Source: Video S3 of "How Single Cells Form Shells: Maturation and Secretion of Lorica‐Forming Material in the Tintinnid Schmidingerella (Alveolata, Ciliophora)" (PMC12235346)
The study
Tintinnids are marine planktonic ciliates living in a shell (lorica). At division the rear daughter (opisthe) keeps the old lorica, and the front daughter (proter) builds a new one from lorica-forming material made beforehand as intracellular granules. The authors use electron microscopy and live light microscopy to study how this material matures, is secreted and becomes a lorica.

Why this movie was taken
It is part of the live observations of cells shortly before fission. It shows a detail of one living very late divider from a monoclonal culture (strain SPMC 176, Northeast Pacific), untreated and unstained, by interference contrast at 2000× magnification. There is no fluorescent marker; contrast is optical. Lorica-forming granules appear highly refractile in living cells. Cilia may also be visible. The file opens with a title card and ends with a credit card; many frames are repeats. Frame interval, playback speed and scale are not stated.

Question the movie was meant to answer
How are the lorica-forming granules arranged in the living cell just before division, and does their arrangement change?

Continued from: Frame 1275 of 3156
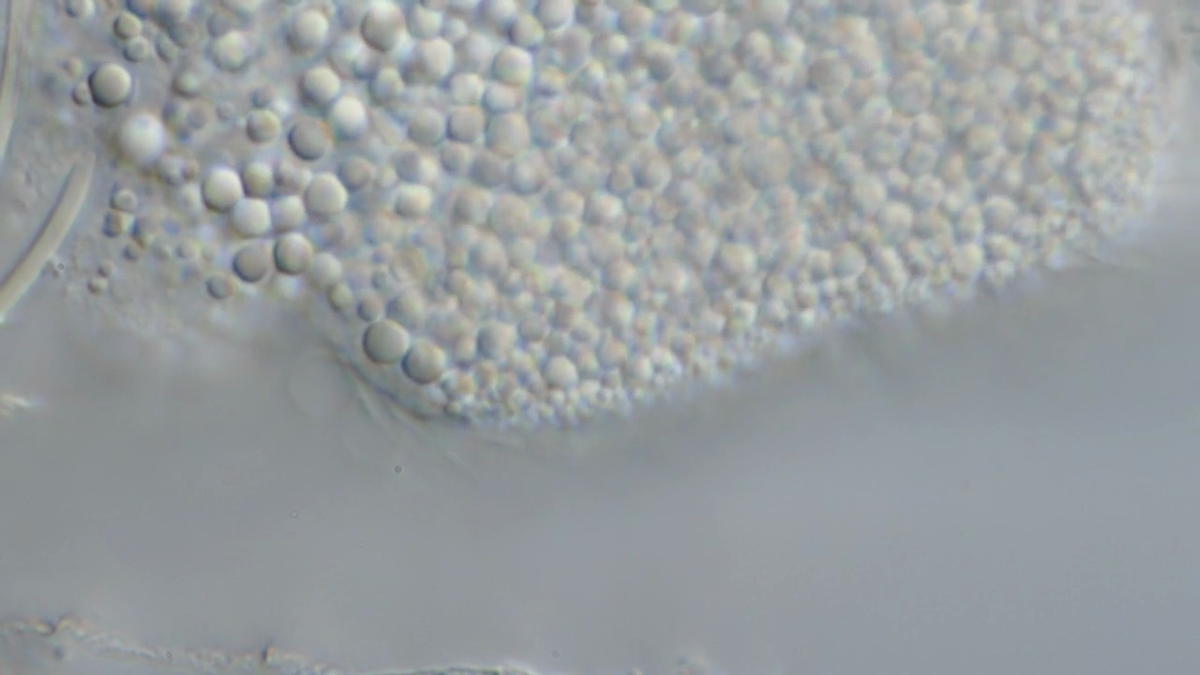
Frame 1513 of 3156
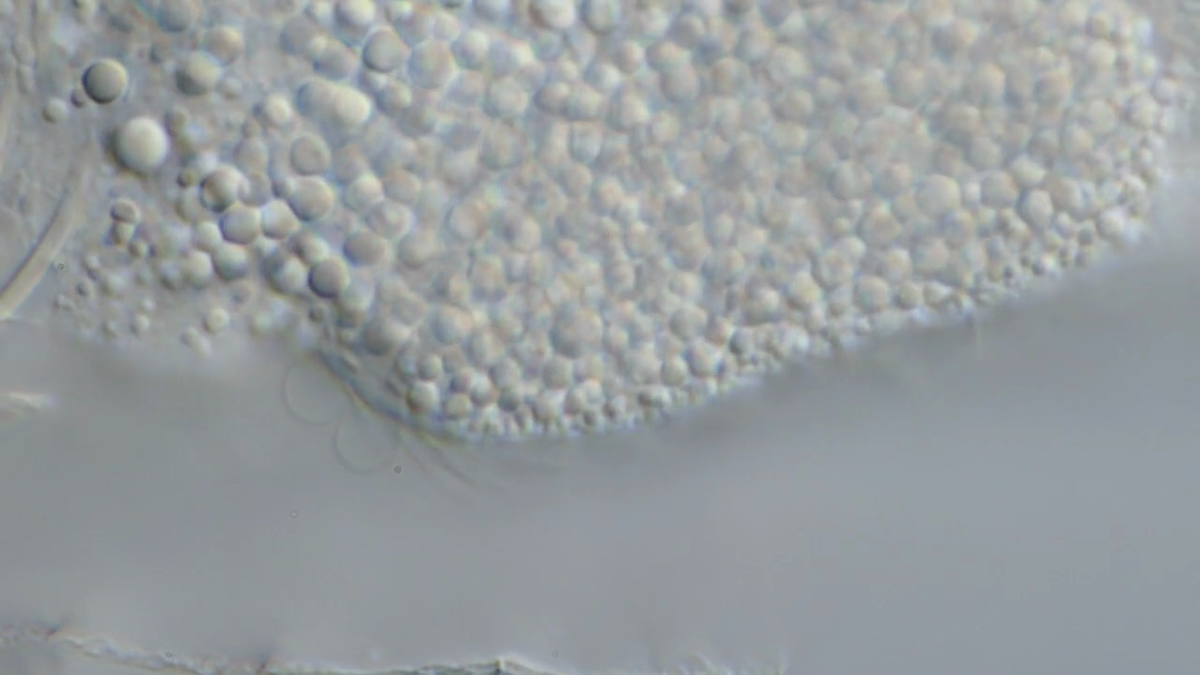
The cell jerks twice more, near frames 1279 and 1411, and its store again comes back with the sorted layout intact. Each time the lobe jumps outward by about the width of a small granule and relaxes, while the granules keep their neighbours. The spacing resembles that in the first clip, so the jerks look like a recurring activity of the cell, probably ciliary, and not a passing disturbance.

Most other change probably comes from depth rather than granule traffic. One of the two large spheres on the lobe's side margin blurs out early. The other persists, then fades near the end without being seen to travel. In the neighbouring loose cytoplasm, medium spheres dim while others sharpen almost where they lie. These stepwise exchanges suggest successive planes, though rising and sinking granules are not excluded.

By the end, the free edge holds a thin, clear border of small granules, one to a few deep, with medium granules directly behind. The border looks no thicker than before, so progressive loading is unsupported.

Fine lines splay from the corner again between jerks, supporting the view that these are cilia. The two faint rings beside the corner have been there since the first clip; they may be curled cilia or thin membrane blebs. They look empty of granules, and no release is visible.

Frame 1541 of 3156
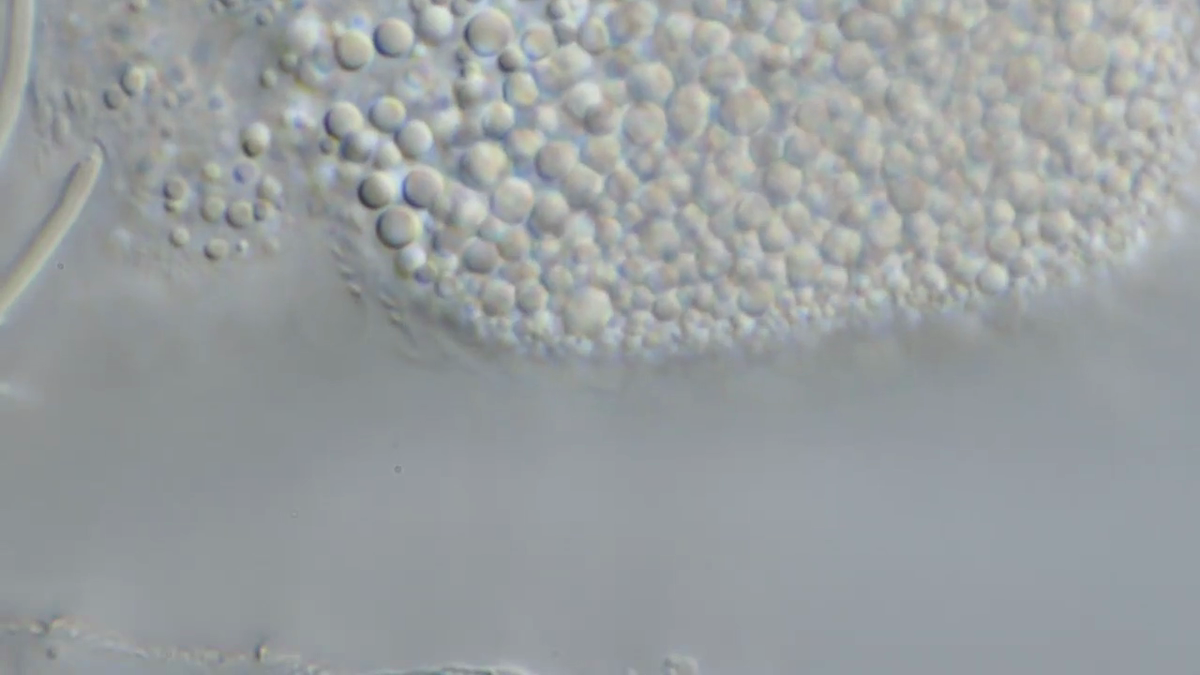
The cell keeps its store sorted across another break in the recording, of unknown length. Very fine granules line the free edge, mostly a few deep, with larger ones inside. The sorting is not absolute, since one large sphere lies close behind the fine layer near the rounded corner. As this is a different clip and probably a different plane, finer granules at the edge cannot be read as new arrivals.

The looser cytoplasm looks different: the largest inclusions and the bridging cluster are gone from view, and a small group of spheres sits apart from the lobe, whose side margin is now lined by well-defined large ones. Flow, a shape change or focal depth could each account for this.

Short, slanted dashes run in rows along that side margin, probably cilia seen foreshortened near their bases, as at the corner during an earlier jerk. Small granules are scarce there, but ciliary rows alone are a poor explanation, because in fixed very late dividers the whole store lies beneath the long lateral ciliary field (PMC11853588). The plane viewed, or where along the field this margin lies, may matter more. Within the new clip the store shifts slightly inward as one, like the recoil after a jerk, and no granule is released.

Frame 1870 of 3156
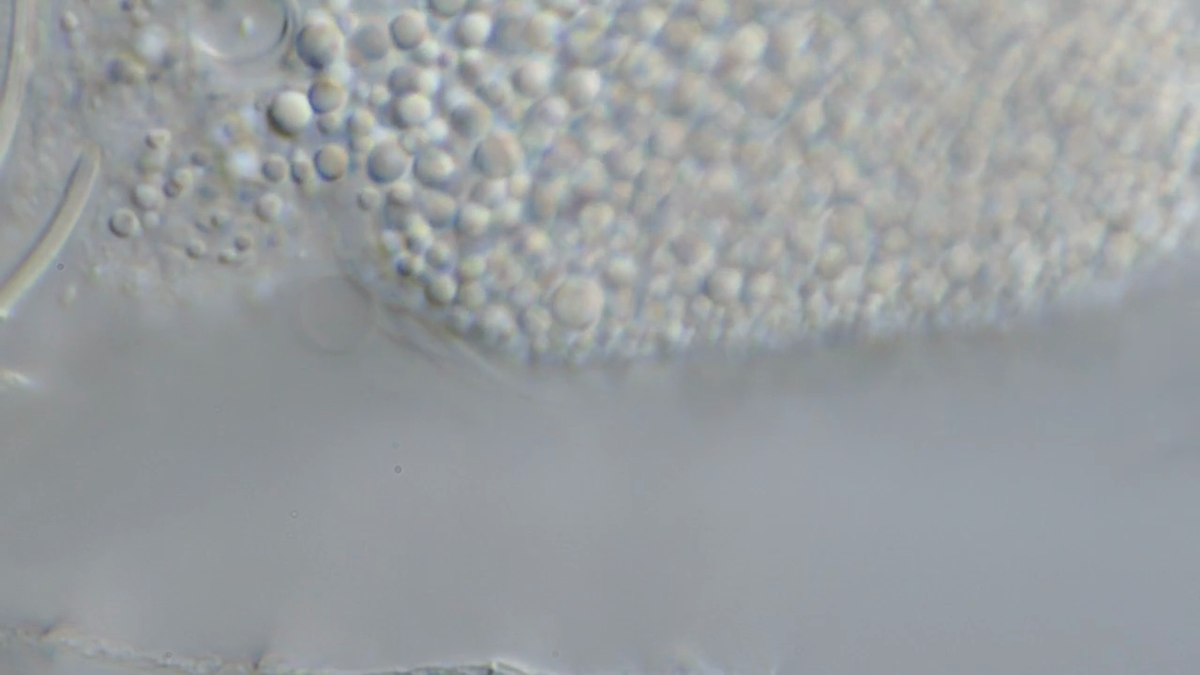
The cell jerks strongly twice, near frames 1633 and 1816, while its cortical layer of fine granules stays in place. Each time the slanted dashes along the side margin and corner appear as the lobe jumps outward, and long, hair-like lines replace them as it settles. The dashes are therefore probably cilia turned or bent toward the viewer, so the cilia change posture together with each jerk. They may drive it, though a contraction that bends them passively is not excluded.

The large sphere near the rounded corner stays close behind the fine layer throughout, so being near the membrane does not mean a granule is small or about to be released. Large spheres along the side margin jostle past one another over most of the interval. Late on, the last prominent one there disappears and smaller spheres line the margin instead. Much of the lobe interior softens at the same time, so a new depth is more likely than replacement by migration. The small group in the looser cytoplasm also shifts away from the lobe, consistent with local flow or flexing.

A large, smooth, clear vacuole comes into view in the looser cytoplasm. It could be a contractile or food vacuole, but no filling or emptying cycle is established. The faint ring outside the cell remains unidentified, and no granule release is visible.

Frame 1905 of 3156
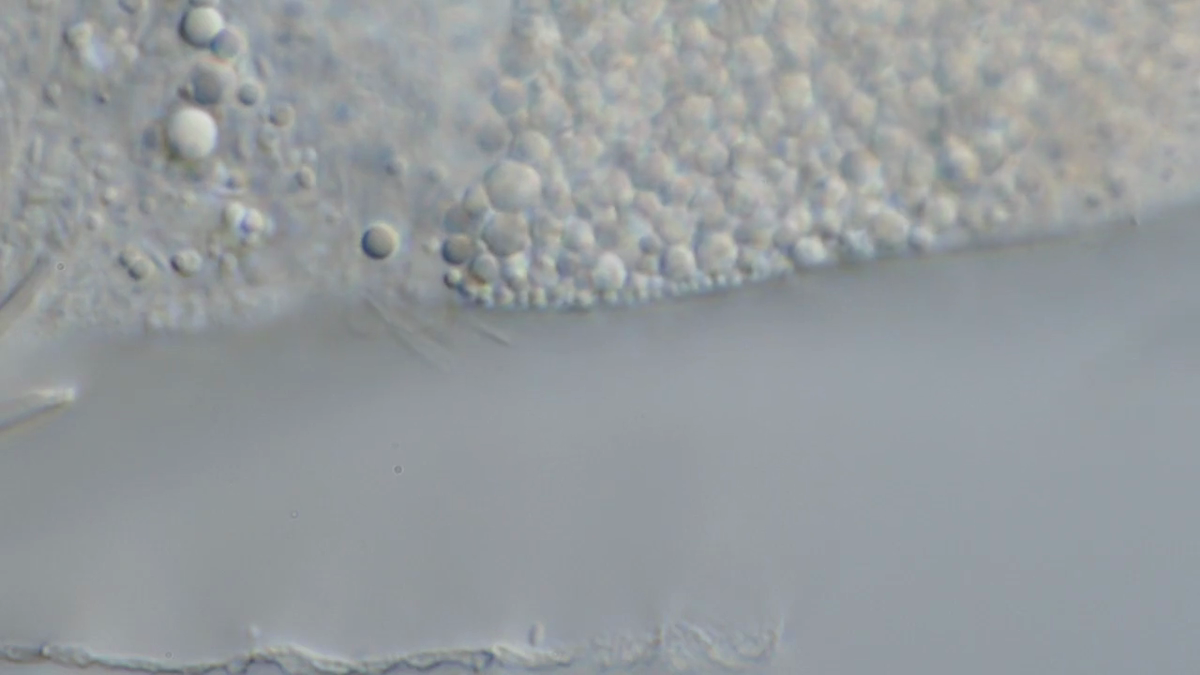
The cell still holds its fine granules at the surface after another recording break of unknown length, but this view shows how patchy that cortical layer can be. Near the rounded corner, small granules form a neat row only one or two deep directly under the membrane. Farther along the free edge, medium and large granules reach almost to the margin, so small ones do not monopolise the cortex. The thinner row does not mean that granules were secreted, since a different plane or part of the edge may be in view.

A broad zone of clear cytoplasm now separates the packed lobe from the looser inclusions, with one prominent sphere isolated within it. The store keeps a fairly definite boundary without a visible membrane there, so something, perhaps cytoskeleton or simple crowding, may hold it together. Regional flow, a shape change or focus could each explain the wider gap.

Within the new clip the granules barely move, while fine lines at the corner change visibility, as beating cilia would. No release is visible.

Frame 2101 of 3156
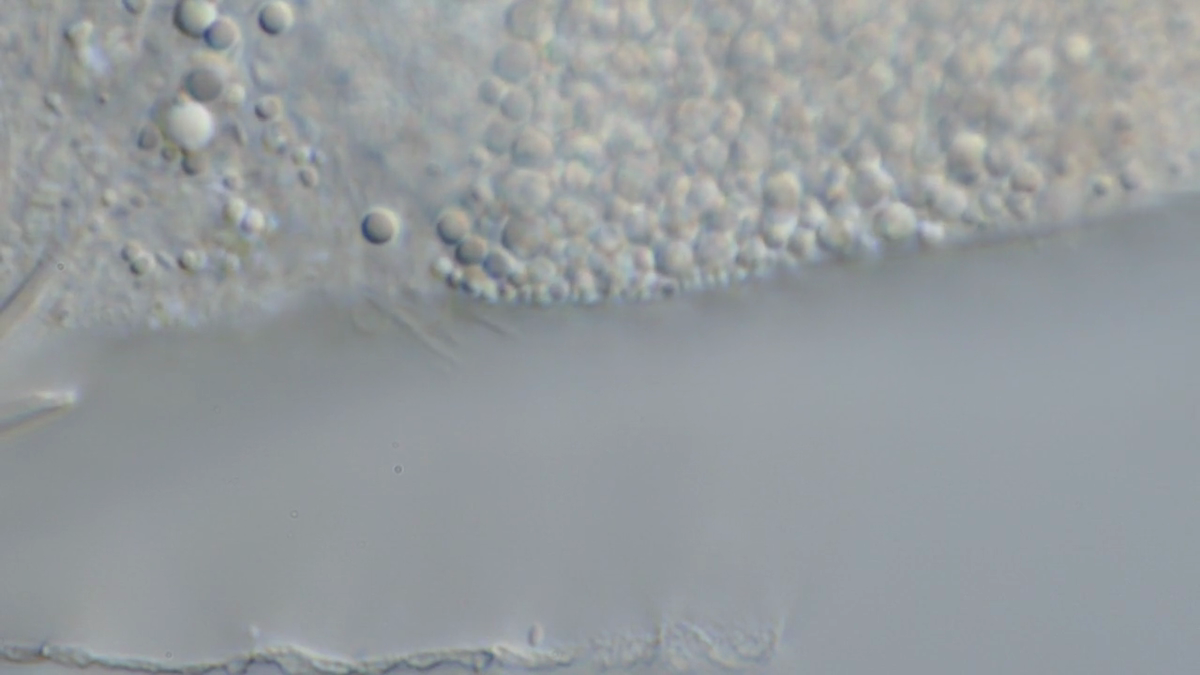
The cell keeps its fine granules as a narrow row beneath the membrane while the larger ones behind it slowly jostle. The row near the rounded corner persists, about two small granules deep and without clear thickening or thinning. This suggests small granules are held at the cortex, perhaps docked, although packing into the narrow edge remains possible.

Once, near frame 1969, the cell draws in slightly, jumps outward and settles, as in the earlier clips. The isolated sphere in the clear gap and the row at the membrane ride along with it. Only shifts relative to neighbours therefore count as rearrangement. Farther along the free edge, a medium granule close to the membrane creeps along the edge and slightly inward, while a larger neighbour hardly moves relative to it. Movement at the cortex is therefore not one-way toward the membrane.

The large sphere on the lobe's side margin fades midway, and others sharpen at the corner, more likely through depth than travel. The clear gap and its isolated sphere persist, supporting a real separation between store and looser cytoplasm. Late on, another sphere appears among the loose inclusions, its origin unseen. No granule is followed from interior to membrane or seen released.

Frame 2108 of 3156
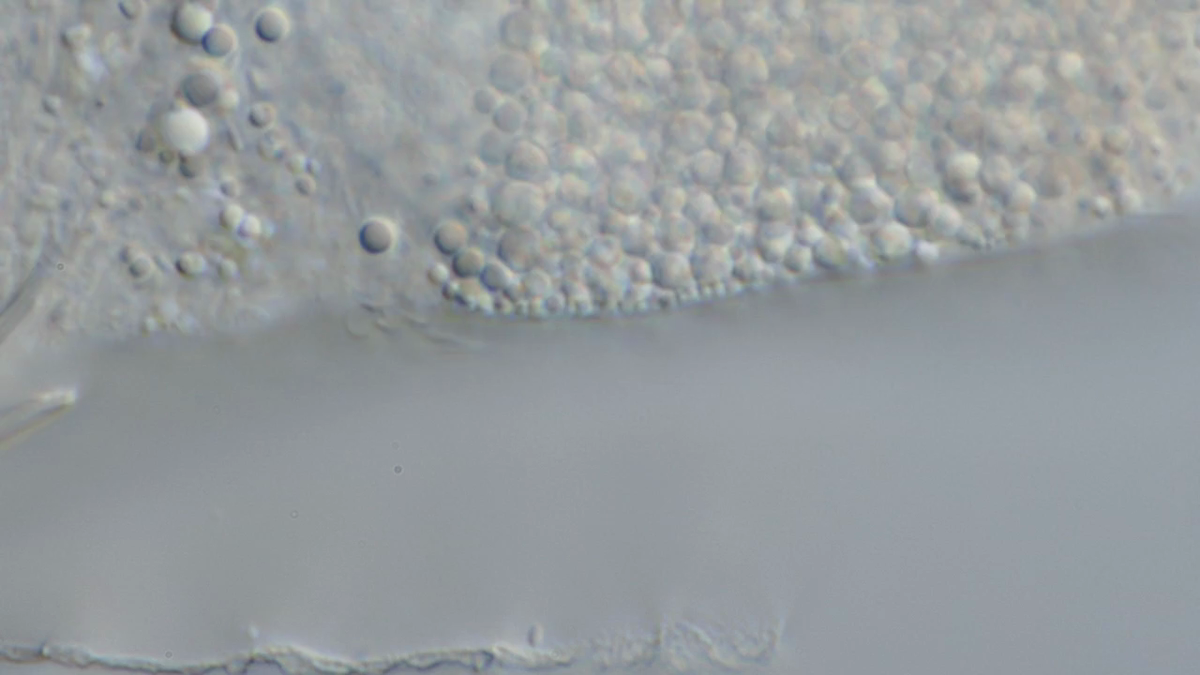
The cell begins another jerk, carrying the granule store with it rather than rearranging it. After drawing in slightly, the lobe and looser inclusions, including the isolated sphere, shift together toward the free edge, while a filmy strand outside stays fixed, so the recording frame is not drifting. The free edge moves farther away from the rounded corner than at it, so the cell probably tilts or flexes a little.

Granules along the margin largely keep their neighbours, and the fine row stays under the membrane at the corner. Many interior granules gain clear outlines at nearly the same time, and a few tiny ones emerge farther along the edge, more likely from the tilt changing depth than from migration.

The long lines at the corner give way to shorter ones lying closer to the surface, the same change of ciliary posture that came with earlier jerks. This coupling makes coordinated ciliary beating a likely driver. Somatic cilia of tintinnids are known to be highly mobile (PMC9306737), but a weak contraction of the cell or its stalk is not excluded. No granule visibly reaches or leaves the membrane.

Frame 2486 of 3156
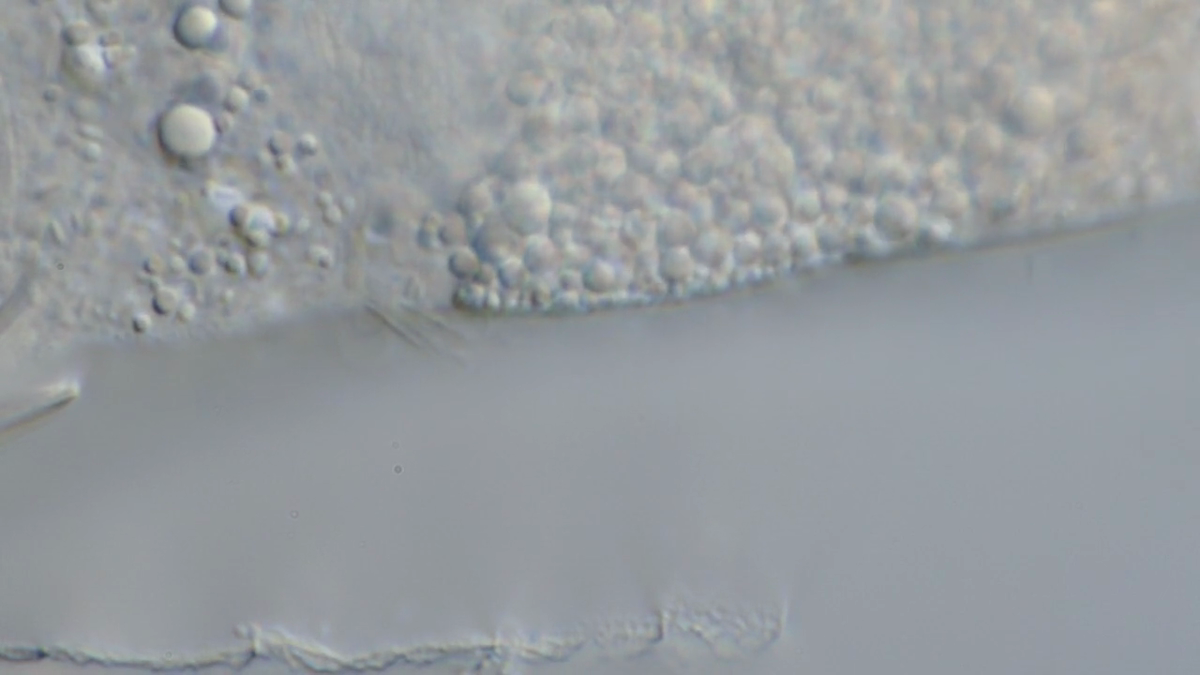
The cell settles from its jerk and holds its small granules under the membrane while the rest of the store only jostles. After the recovery only weaker rocking is seen for most of the interval, so the jerks are not strictly regular. The fine row near the rounded corner persists with no clear thickening. Farther along the edge, a medium granule and a small one on its far side stay paired near the membrane throughout, apart from slight back-and-forth rocking with the cell. Such persistence suggests the granules are held there, by docking or just by packing, and are not in transit. Just beyond the pair, the cortex remains poor in granules, so loading is still uneven.

The isolated sphere in the clear gap stays put for most of the interval, then fades in place late on. At about that time, more small spheres sharpen in the looser cytoplasm, and cilia-like lines return at the corner. A shift in focal depth explains these together better than traffic, though slight sinking or tilting of the cell would do the same.

Short lines, probably cilia, briefly project from the free edge; no granule is seen joining the membrane or being secreted.

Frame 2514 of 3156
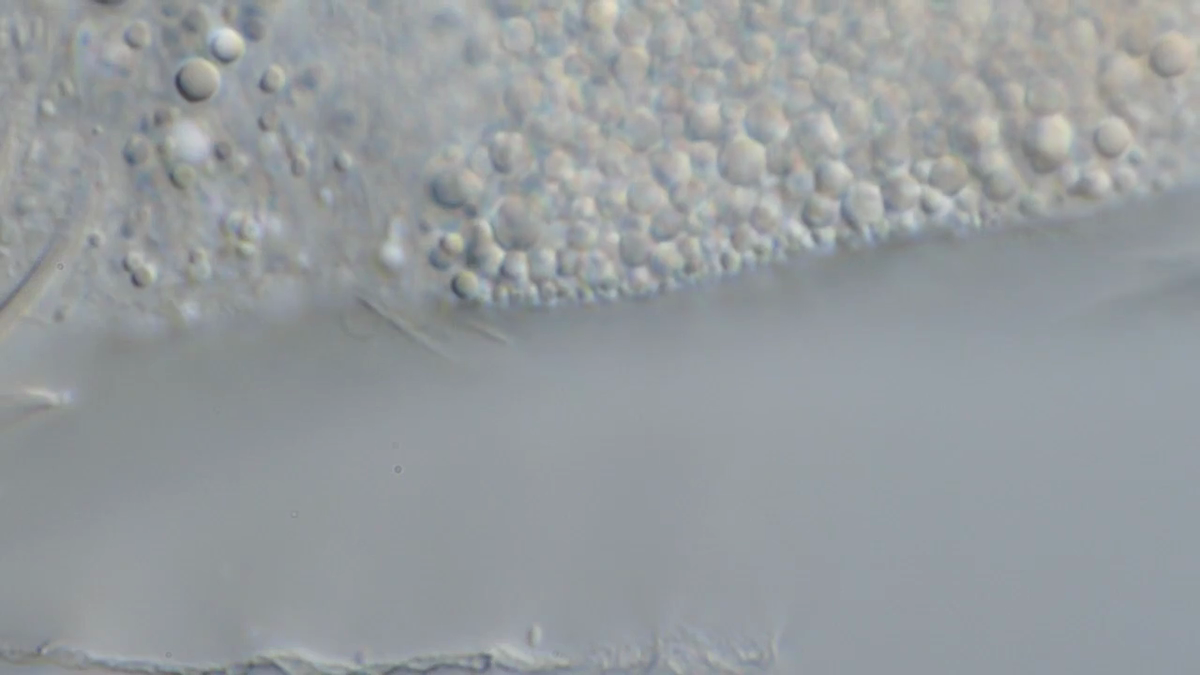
The cell keeps its size-sorted store across another recording break of unknown length. Small granules again form a row, one to a few deep, beneath the membrane from the rounded corner along the free edge. Behind them the granules grade quickly into medium and large ones.

The row now continues farther along the edge, and granules lie close to the margin where the last clip showed a nearly empty cortex. That could reflect recruitment during the gap. But the membrane outline is softer while many interior granules are crisper, so a different depth is more likely. My earlier reading of uneven cortical loading may therefore have come partly from the plane viewed.

In the looser cytoplasm, the large inclusions and small clusters have a new arrangement, and a bright, teardrop-shaped body of unknown nature lies near the lobe. Flow or depth could explain both. The cilia-like lines return near the corner, suggesting the cell kept roughly the same orientation. Granules barely move within the new clip, and none is seen secreted.

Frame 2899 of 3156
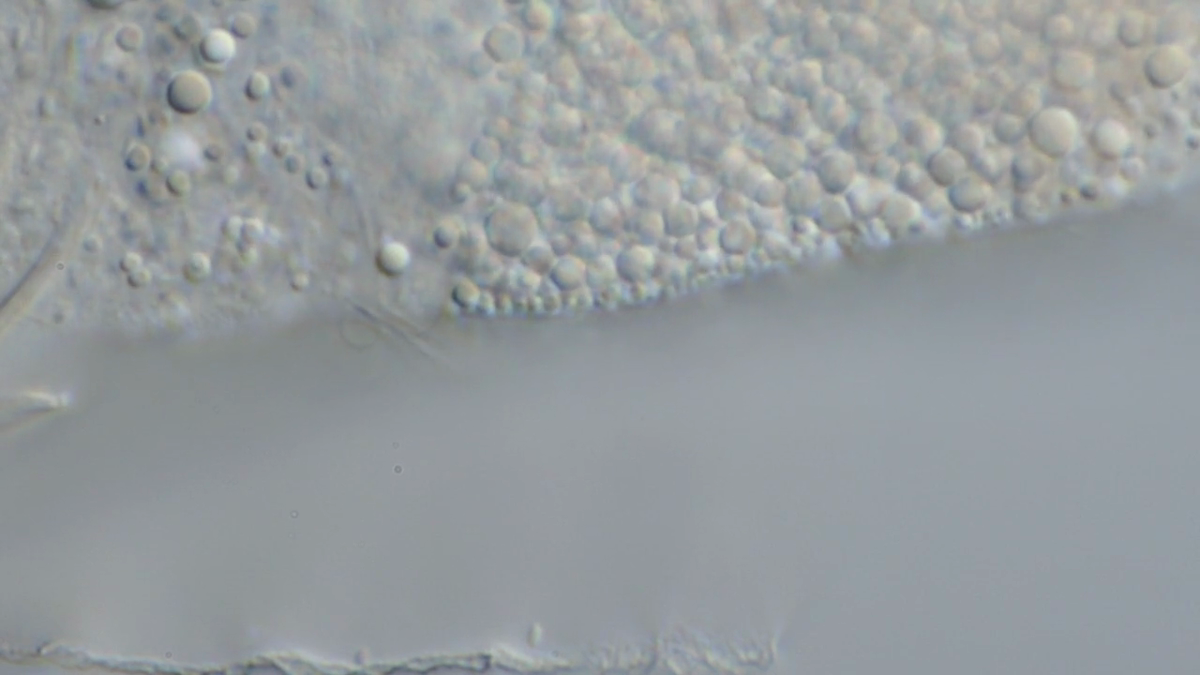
The cell keeps its fine granules at the surface while the larger ones behind them jostle and change partners. A cluster of tiny granules far along the free edge stays beneath the membrane through most of the interval as medium granules above it are repeatedly replaced. That contrast fits fine granules being retained at the cortex, by docking or by wedging into the narrow edge, but net migration to the membrane is still not shown.

The whole-cell jerks are back at full strength, near frames 2566, 2734 and 2875. The lobe jumps outward by about one small granule's width or a little more and returns, and the fine row stays at the membrane each time.

Far along the edge, a large granule looks irregular early on, then round and sharp again almost in place. Overlapping granules at different depths explain this better than fusion, which is not seen.

The teardrop-shaped body beside the lobe comes into focus as a round sphere with a small, fainter companion attached or lying just above it, which explains its earlier shape. In the looser cytoplasm, two large inclusions creep slightly and small ones regroup, consistent with weak local flow. Fine, probably ciliary, lines change at the corner. The free edge stays intact, with no visible secretion.

